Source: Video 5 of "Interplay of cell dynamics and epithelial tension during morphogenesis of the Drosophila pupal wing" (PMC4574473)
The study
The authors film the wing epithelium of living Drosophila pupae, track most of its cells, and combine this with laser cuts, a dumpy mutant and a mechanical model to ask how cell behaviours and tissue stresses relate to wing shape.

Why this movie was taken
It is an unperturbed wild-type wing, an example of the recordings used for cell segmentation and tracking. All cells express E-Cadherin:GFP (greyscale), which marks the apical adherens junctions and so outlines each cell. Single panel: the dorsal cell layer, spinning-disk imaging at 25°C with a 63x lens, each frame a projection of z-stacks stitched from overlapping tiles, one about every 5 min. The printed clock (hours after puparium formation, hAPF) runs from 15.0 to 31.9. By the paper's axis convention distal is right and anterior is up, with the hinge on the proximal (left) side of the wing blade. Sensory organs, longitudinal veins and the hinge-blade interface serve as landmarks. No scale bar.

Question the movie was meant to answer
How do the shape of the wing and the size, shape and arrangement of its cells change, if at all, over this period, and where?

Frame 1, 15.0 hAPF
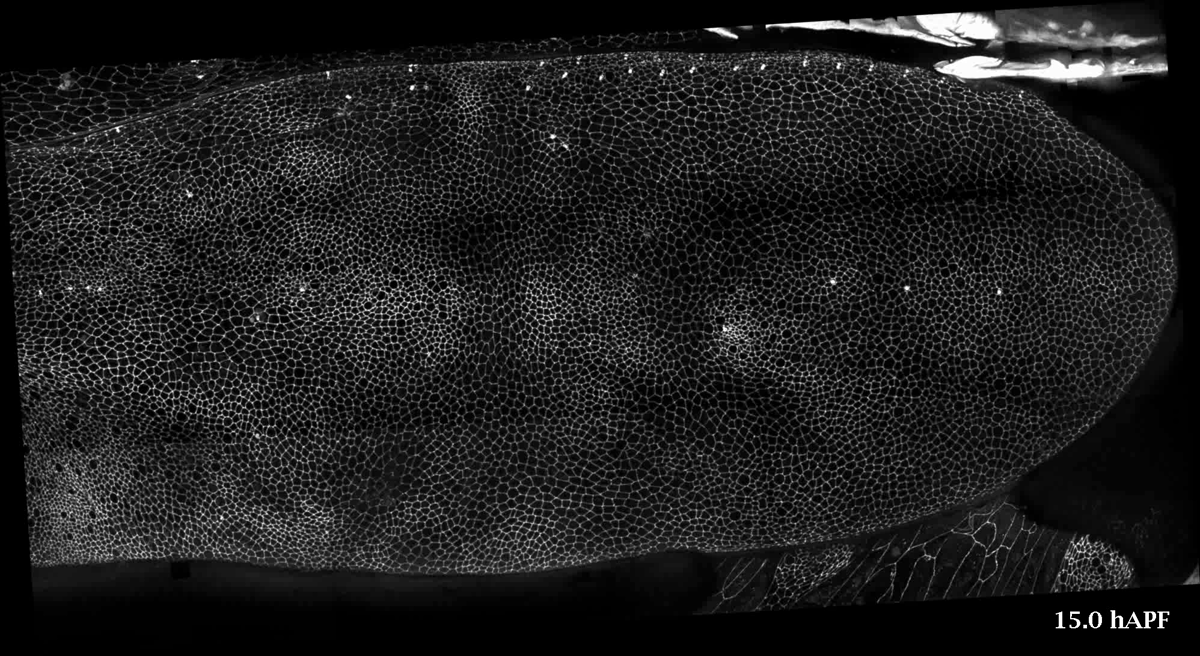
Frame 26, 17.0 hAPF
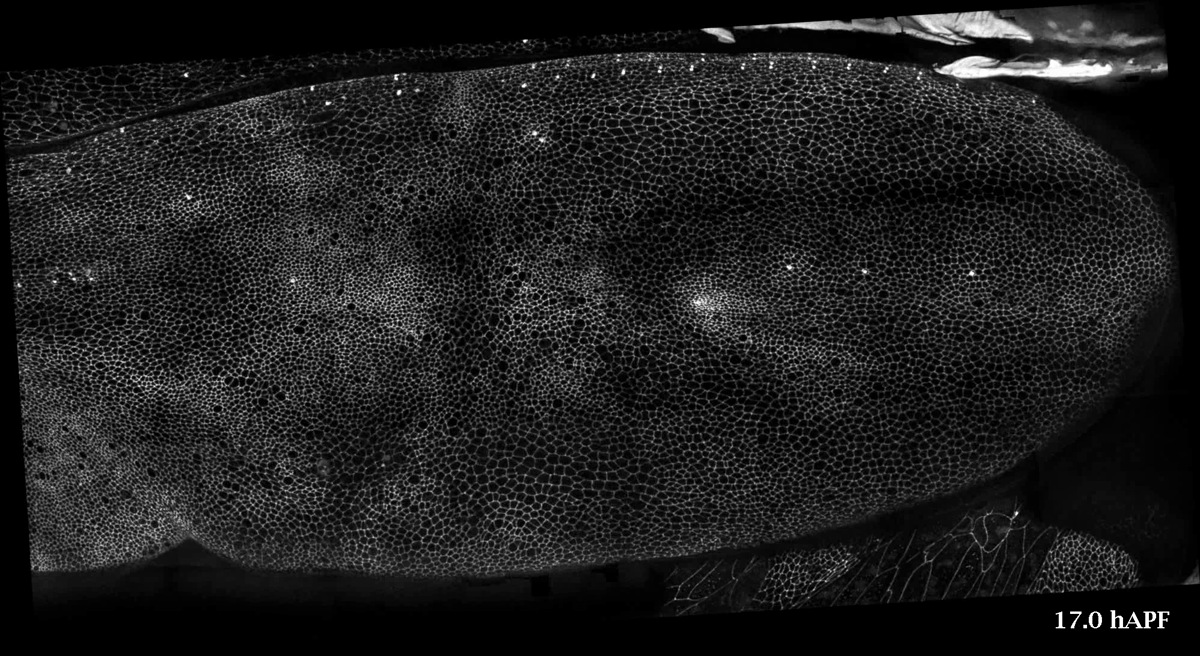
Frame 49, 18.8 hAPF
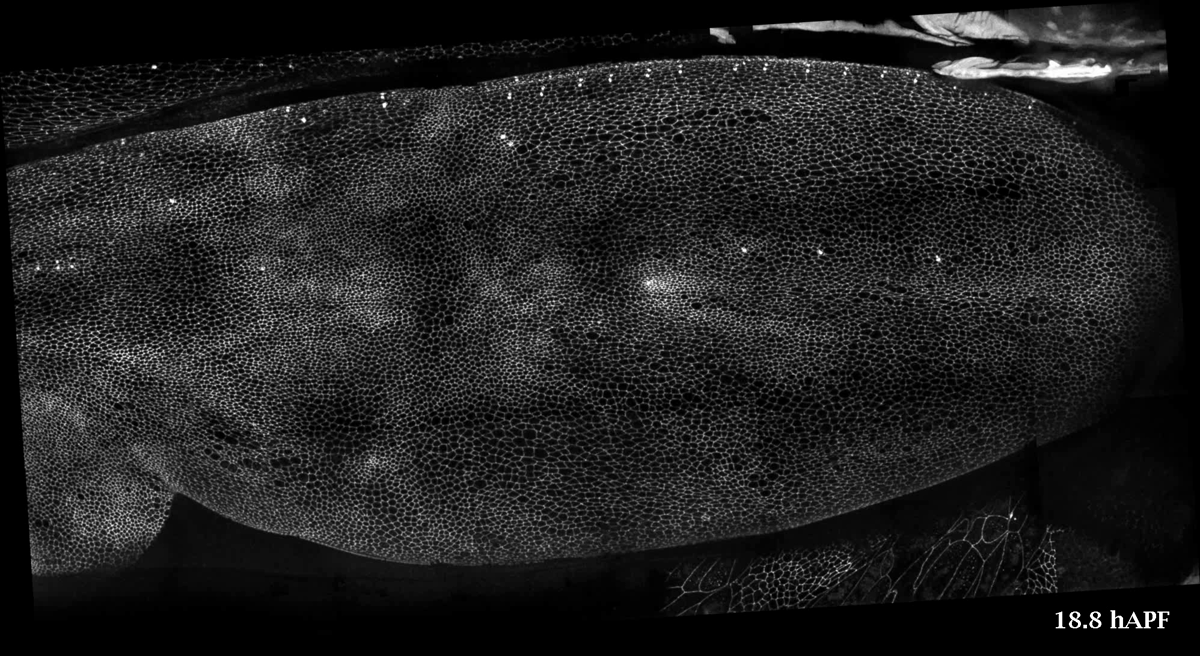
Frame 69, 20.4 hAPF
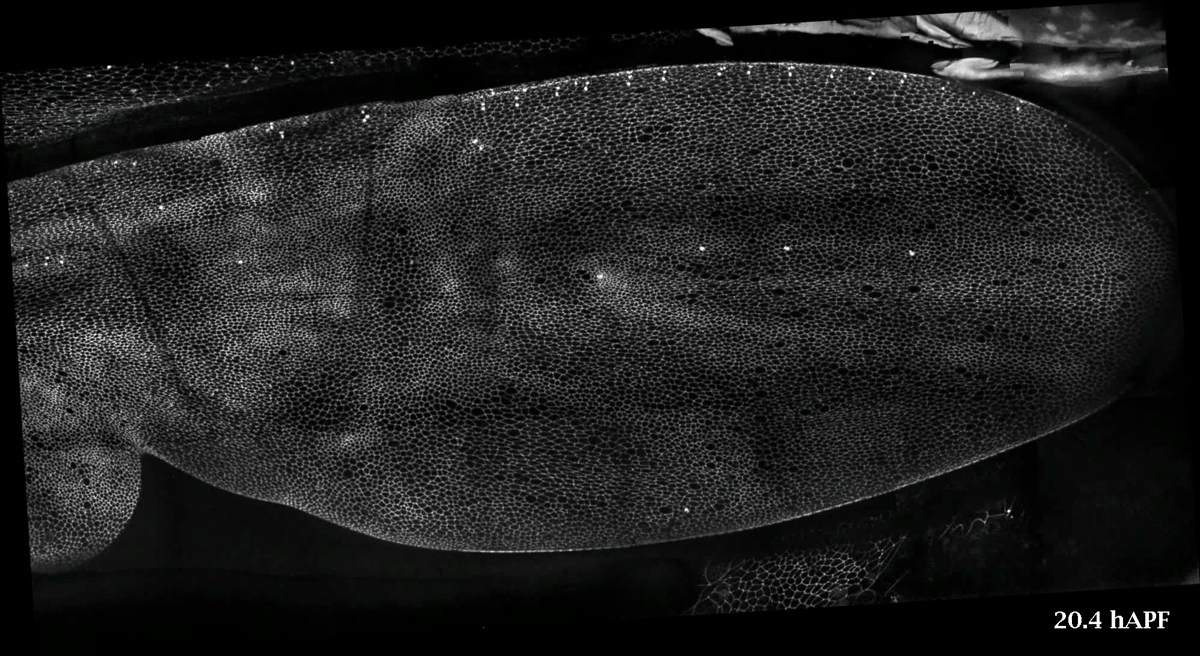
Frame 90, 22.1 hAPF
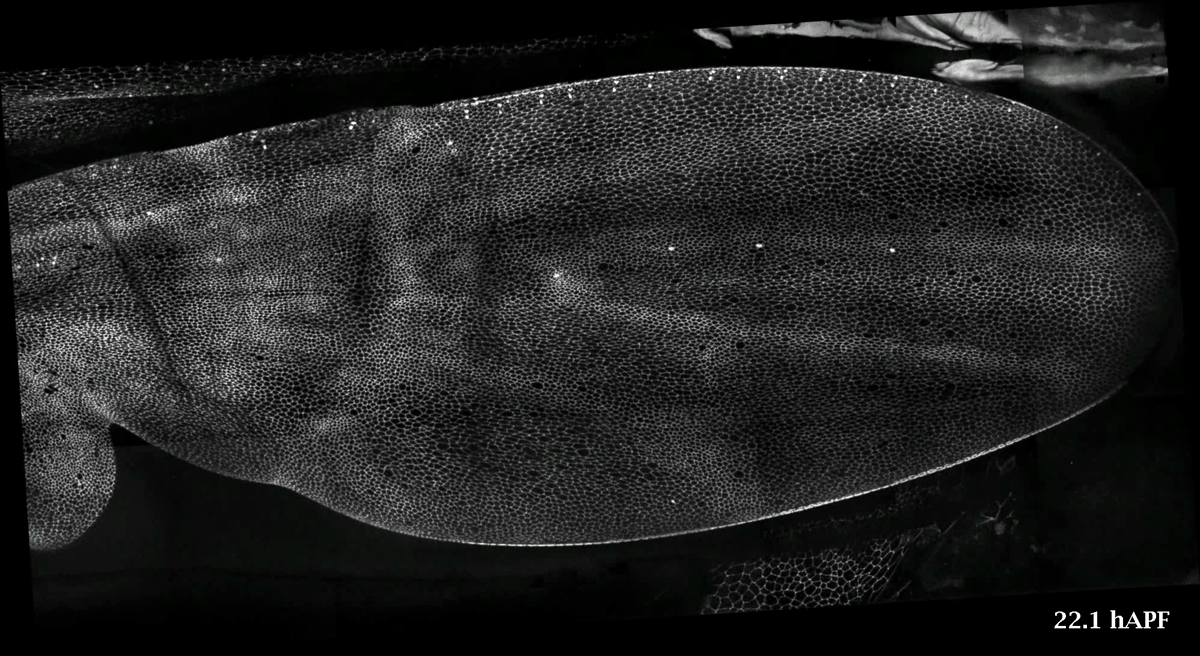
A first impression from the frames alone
The switch from shortening to lengthening seems to travel from the distal blade toward the hinge. By eye, the gaps between the four midwing organs do not stretch together. The distalmost gap and the tissue beyond it lengthen from about 17 hAPF. The most proximal gap first stays level or shortens until about 18.5-19 hAPF, then lengthens mainly between about 20 and 26 hAPF. The earlier notes found that the still more proximal blade shortens until 24.1 and lengthens only afterwards, next to the contracting interface band. Together these suggest a boundary between compressed and extended tissue that moves proximally. A simple pull on an anchored sheet would strain the tissue along its length at the same time. The order could arise from earlier softening of distal tissue, late anchoring of the proximal margin, the order of divisions, or a hinge contraction that is itself a travelling zone. The cause is a guess, and the proximal landmark is diffuse at the start, so its first positions are uncertain.

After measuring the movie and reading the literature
Wing blade starts stretching last near the hinge
In one live, unperturbed fly pupal wing, tissue nearest the hinge kept shortening for hours while the outer blade was already lengthening, and the border between the two moved back toward the hinge between about 17 and 25 hours of pupal life.

As the hinge of a fly pupal wing contracts, it pulls on a blade whose edge is tied to the cuticle. Does the whole blade stretch at once? In the one unperturbed wing available, it does not. The cause is untested: no independent early wing, no cell-level split of strain and no force data could be had.

Of three gaps between four sensory organs, the distal one lengthened from the start, the middle one waited until about 18 h, and the proximal one shrank until 17.3 h, stayed level to about 18 h, then grew. Tracking all tissue between L3 and L4 backwards gives lasting elongation from 17.4 h about 40% of the way out, 20.2 h at 20%, 21.5 h at 11% and about 25 h at 6%. This order held in 7 of 7 overlapping bands of the wing. Elongation also ended later toward the hinge, with exceptions at the dim tip and a flat stretch in mid-blade. In the distal half, onset precedes usable data, so the moving border is seen only in the proximal 40%. The method recovered a known strain step.

The reader's 'compression' needs correcting. At 20% of the way out, tissue shrank at about 3 %/h in both directions with little shear, and the change from area loss to gain moved toward the hinge between about 18 and 25 h. Two results go against a purely proximal contraction. At 17-18 h much of the distal blade lost as much area, and lengthened only because it sheared. And right beside the hinge, shortening was mostly along the wing.

Perturbed wings are single cases. In the distally cut wing, the late switch still ran toward the hinge (21, 24, 27 h). In the anteriorly cut wing, proximal tissue lengthened late, but stood still rather than shortening beforehand. In the dumpy wing, distal gaps rose briefly and then fell, which fits a need for anchorage. A retreating contraction is my best reading; graded softness, cell narrowing and tilt remain open.

The source paper states that shear decreases 'beginning distally and proceeding proximally', which is the second half of the finding. Its Fig. 5 shows only the anisotropic part and Fig. 3 averages area over the blade. Several figures, including the dumpy shear maps, were not opened. Keyword reading of four other papers found regional differences but no such front; the wing maps of PMC4811803 could hold it.

Mapping isotropic rate against position in the paper's three tracked wings would decide.

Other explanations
1. Passive response of a sheet with graded softness or anchorage (0.28). For: dumpy loses sustained distal lengthening; the 17-18 h difference is in shear, with area loss also distal. Against: the late switch remains in the one distally cut wing; a PD pull alone does not give two-way loss at x=460.
2. Division order or cell narrowing (0.15). For: the paper's blade-mean area loss until about 21 h coincides with divisions and cell shrinkage (Fig. 3D), and early area loss here is widespread. Against: nothing decisive; not measured here.
3. Tilt, folding or flattening in projection (0.1). For: dark creases near the hinge at 20 h, dim tip, no z-data. Against: gradients are smooth, organ gaps agree, and late proximal lengthening recurs in two wings with folds elsewhere.
4. A travelling mechanical or biochemical signal (0.02): untested; a decaying fixed gradient would look the same.

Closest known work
Nearest: PMC4574473 (source, opened): same wing; reports distal-to-proximal decay of shear and plots shear maps. Left as new: the order of onset in the proximal 40%, the axial shortening there while distal tissue lengthens, and the proximal movement of the area sign change, all in 1 wing. PMC4811803 (opened by keyword): 2-h deformation maps of one pupal wing, 15-32 h, described as heterogeneous (anterior/posterior v medial); may hold the pattern, wing figure not viewed. PMC11806038 (opened by keyword): proximal v distal regions at 24-32 h, proximal more stressed; agrees, but starts too late. PMC4946903 (opened by keyword): vein v intervein timing; no axial front in passages read. PMC7617321 (opened by keyword): distal blade, 16-18 h only. PMC10843330 seen in search, not opened.

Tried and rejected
Dumpy velocimetry rejected: a stationary dark line near x=515 gave false ±10-19 %/h strain; only organ gaps a-b, b-c, c-d kept; the cross-vein organ track was lost at about 20 h (68 to 38 px). First dumpy attempt failed on a slicing error. 15-16 h rates and the tip beyond x about 1080 not used. No cell segmentation. Videos 6 and 7 viewed, not digitised. My earlier wording that distal tissue in general gains area while proximal tissue shrinks was dropped: at 17-18 h x=780-940 also lost area.

